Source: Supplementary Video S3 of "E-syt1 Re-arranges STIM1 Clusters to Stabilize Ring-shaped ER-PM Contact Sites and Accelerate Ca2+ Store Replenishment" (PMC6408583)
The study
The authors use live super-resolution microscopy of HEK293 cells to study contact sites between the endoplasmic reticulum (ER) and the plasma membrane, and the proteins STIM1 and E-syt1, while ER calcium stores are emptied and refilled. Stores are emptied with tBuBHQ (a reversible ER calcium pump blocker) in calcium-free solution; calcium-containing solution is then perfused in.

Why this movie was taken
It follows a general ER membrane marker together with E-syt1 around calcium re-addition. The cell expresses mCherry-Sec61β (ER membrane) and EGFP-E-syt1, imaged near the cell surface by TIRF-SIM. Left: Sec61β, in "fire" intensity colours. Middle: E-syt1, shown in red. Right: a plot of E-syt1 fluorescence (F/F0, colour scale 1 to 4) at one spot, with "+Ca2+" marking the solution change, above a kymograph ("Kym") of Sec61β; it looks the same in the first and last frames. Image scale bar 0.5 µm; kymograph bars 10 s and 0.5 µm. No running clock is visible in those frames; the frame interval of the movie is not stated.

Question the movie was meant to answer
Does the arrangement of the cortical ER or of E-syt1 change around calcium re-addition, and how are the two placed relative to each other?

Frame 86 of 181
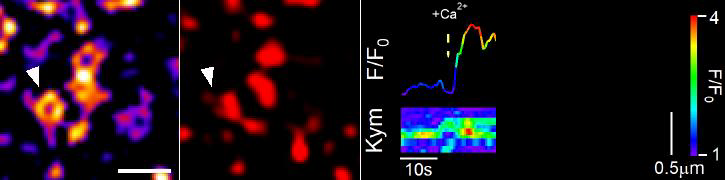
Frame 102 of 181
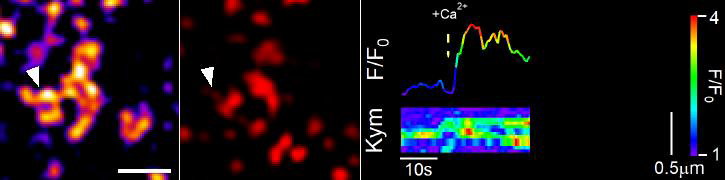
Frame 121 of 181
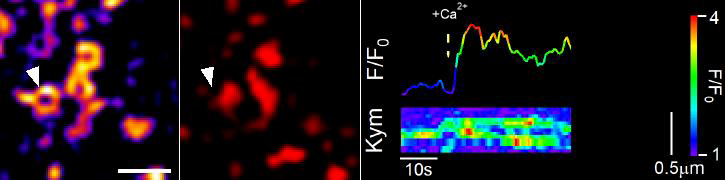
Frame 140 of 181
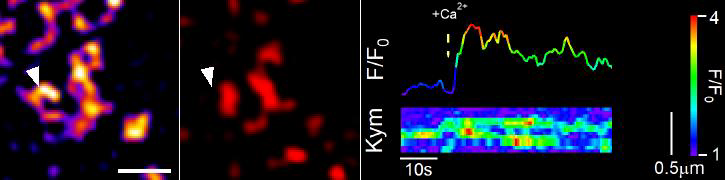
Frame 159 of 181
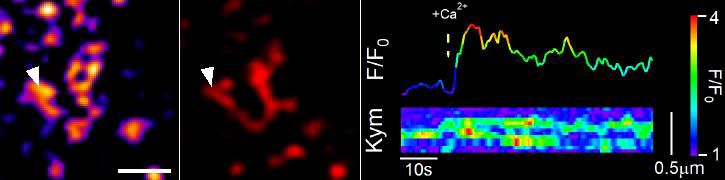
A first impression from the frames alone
A long-lived E-syt1 punctum sits over almost no Sec61β. Seen: this punctum stays bright from about frame 83 to the end, divides and rejoins around frames 102-114, and stretches into a short strand late, while Sec61β there is barely above background. It keeps its signal while tether at other contacts falls. Established: E-syt1 is an ER-anchored protein, so ER should be present. Inference: the ER there may be very thin or flattened, or E-syt1 may form a domain that excludes Sec61β. Its separate kinetics suggest a different kind of contact from the ring sites.

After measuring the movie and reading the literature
Calcium-triggered tether patch that loses its ER marker
In one cell, after calcium was added back, one patch of the tether protein E-syt1 lost the general ER membrane marker within about 8 seconds and then remained for about a minute with almost none of it, and one similar patch in a second movie lost an ER lumen marker.

What cannot be settled comes first: whether ER membrane remains under this patch needs a second membrane marker in the same cell or EM, and the Sec61β finding is one patch in one cell.

E-syt1 is anchored in the ER, so bright E-syt1 with no ER marker beneath it needs explaining. The observation holds. In frames 90-181 the patch has Sec61β at background (median 0.84 against 105 in other E-syt1 objects; below 5 in 87 of 92 frames), with a dark surround, so it is not a ring hole. Gain does not reveal any, and it stays dark with the channels shifted by up to 6 px (median 4.4). No other E-syt1 object of 250 px or more was like it: 0 of 163 before calcium, 0 of 159 in frames 90-181. Small objects are different: 49 of 433 are Sec61β-poor late on, and a few were before calcium. Size and persistence, not poverty alone, set the patch apart.

As calcium enters, an arch of E-syt1 brightens. One end becomes the right ring contact, the other the patch. A Sec61β spot at the patch's tip disappears over about 8 s while E-syt1 stays. The patch's E-syt1 is kept to about frame 115, while the ring's falls to about a quarter, and then halves; the middle contact keeps more. 'Keeps its signal' to the end is too strong, and a different kind of contact is not shown.

One similar event appears in S4 with a luminal marker. An E-syt1 tail beside the arrowed ring is KDEL-free in 26 of 26 frames from 110 to 135 and in none of 40 before calcium; correcting a 2-4 px channel offset does not remove it. Its E-syt1 also halves, but the KDEL/E-syt1 ratio falls from 0.64 to 0.05, far more than that. It shrinks later. S2 gave only weak patches.

The paper already says calcium-evoked E-syt1 puncta are devoid of Sec61β and KDEL, but describes them as enclosed by rings; Figs 2, 4, 5, S3, S4 and S6 add no ring-free case. In yeast without reticulons, an E-Syt homologue sits apart from a translocon protein on curved cortical ER. The principle is known. What remains new is the single ring-free patch and how it formed.

Marker depletion relative to E-syt1 is seen. Thin or curved ER is inference. Weak ER clipped by processing is the main rival, and non-ER E-syt1 is not excluded.

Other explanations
(1) Ordinary but dim, thin or deeper ER cut to zero by SIM reconstruction and display clipping (about 0.28). For: empty background also reads about 0-1, so weak signal would vanish; small E-syt1 objects are Sec61β-poor in 49 of 433 object-frames. Against: large objects elsewhere are never so (0 of 159; median 116). It cannot be excluded from a processed movie. (2) Misregistration (below 0.03). S3 shifts are 1-5 px and the patch is still dark for any shift up to 6 px. In S4 there is a real 2-4 px offset, but the tail persists after correcting it (84-198 px in 8 of 9 frames tested; the ninth precedes the tail). (3) Local loss of red illumination or bleaching (about 0.05). For: 22 of 49 small Sec61β-poor objects lie near the right edge. Against: bright Sec61β at the ring above and the spot below right, and 27 of 49 lie elsewhere. (4) E-syt1 on non-ER membrane, a cleaved fragment or tether left on the plasma membrane (about 0.09). For: separate from the ring's E-syt1 in many frames. Against: it starts in an ER contact and rejoins intermittently. Not excluded. (5) Saturation creating the patch: rejected, since it has no clipped pixels in frames 161-181 and Sec61β is still absent.

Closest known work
PMC6408583 (source, opened) is nearest: calcium-evoked E-syt1 puncta devoid of Sec61β and KDEL. Same depletion; there it is the hole of an ER ring. PMC6863393 (opened): yeast tricalbins (E-Syt homologues) favour highly curved cortical ER; in cells lacking reticulons Tcb3 puncta show almost no colocalization with Sec63-RFP, and the authors suggest such domains exclude the translocon. Same principle; differs in organism, mutant background and no calcium trigger. PMC8995094 (opened at passages): tethers and cortical ER by EM in HEK-293T; no Sec61β exclusion in those passages. PMC5100027 (abstract only): plant SYT1 and VAP27-1 on distinct contacts. LEFT AS NEW: one ring-free patch, its birth by marker loss from an arm of a contact, and its roughly one-minute life.

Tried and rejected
Rejected: misregistration, duplicated frames (none), saturation. Not decisive or against: placing the patch's own mask at random, a median 0.175 of placements were as dark, because most of the field is empty, so only the comparison with other E-syt1 objects is informative. A whole-object test found 0 marker-free E-syt1 objects of 280 in S4 after calcium and 1 of 1359 in S2: the S4 tail was missed because it joins a ring-associated E-syt1 object, and needed a pixel-wise test, chosen after viewing the movie. S2 pixel-wise hits were 56 patches in 44 of 160 frames after calcium and 3 in 110 before, weak, and STIM1 is not a general ER marker. Small Sec61β-poor objects before calcium (12 of 391, 1 of 170) and after (49 of 433) weaken any claim of uniqueness. Separate kinetics as a distinct contact class: not supported beyond about frame 115.

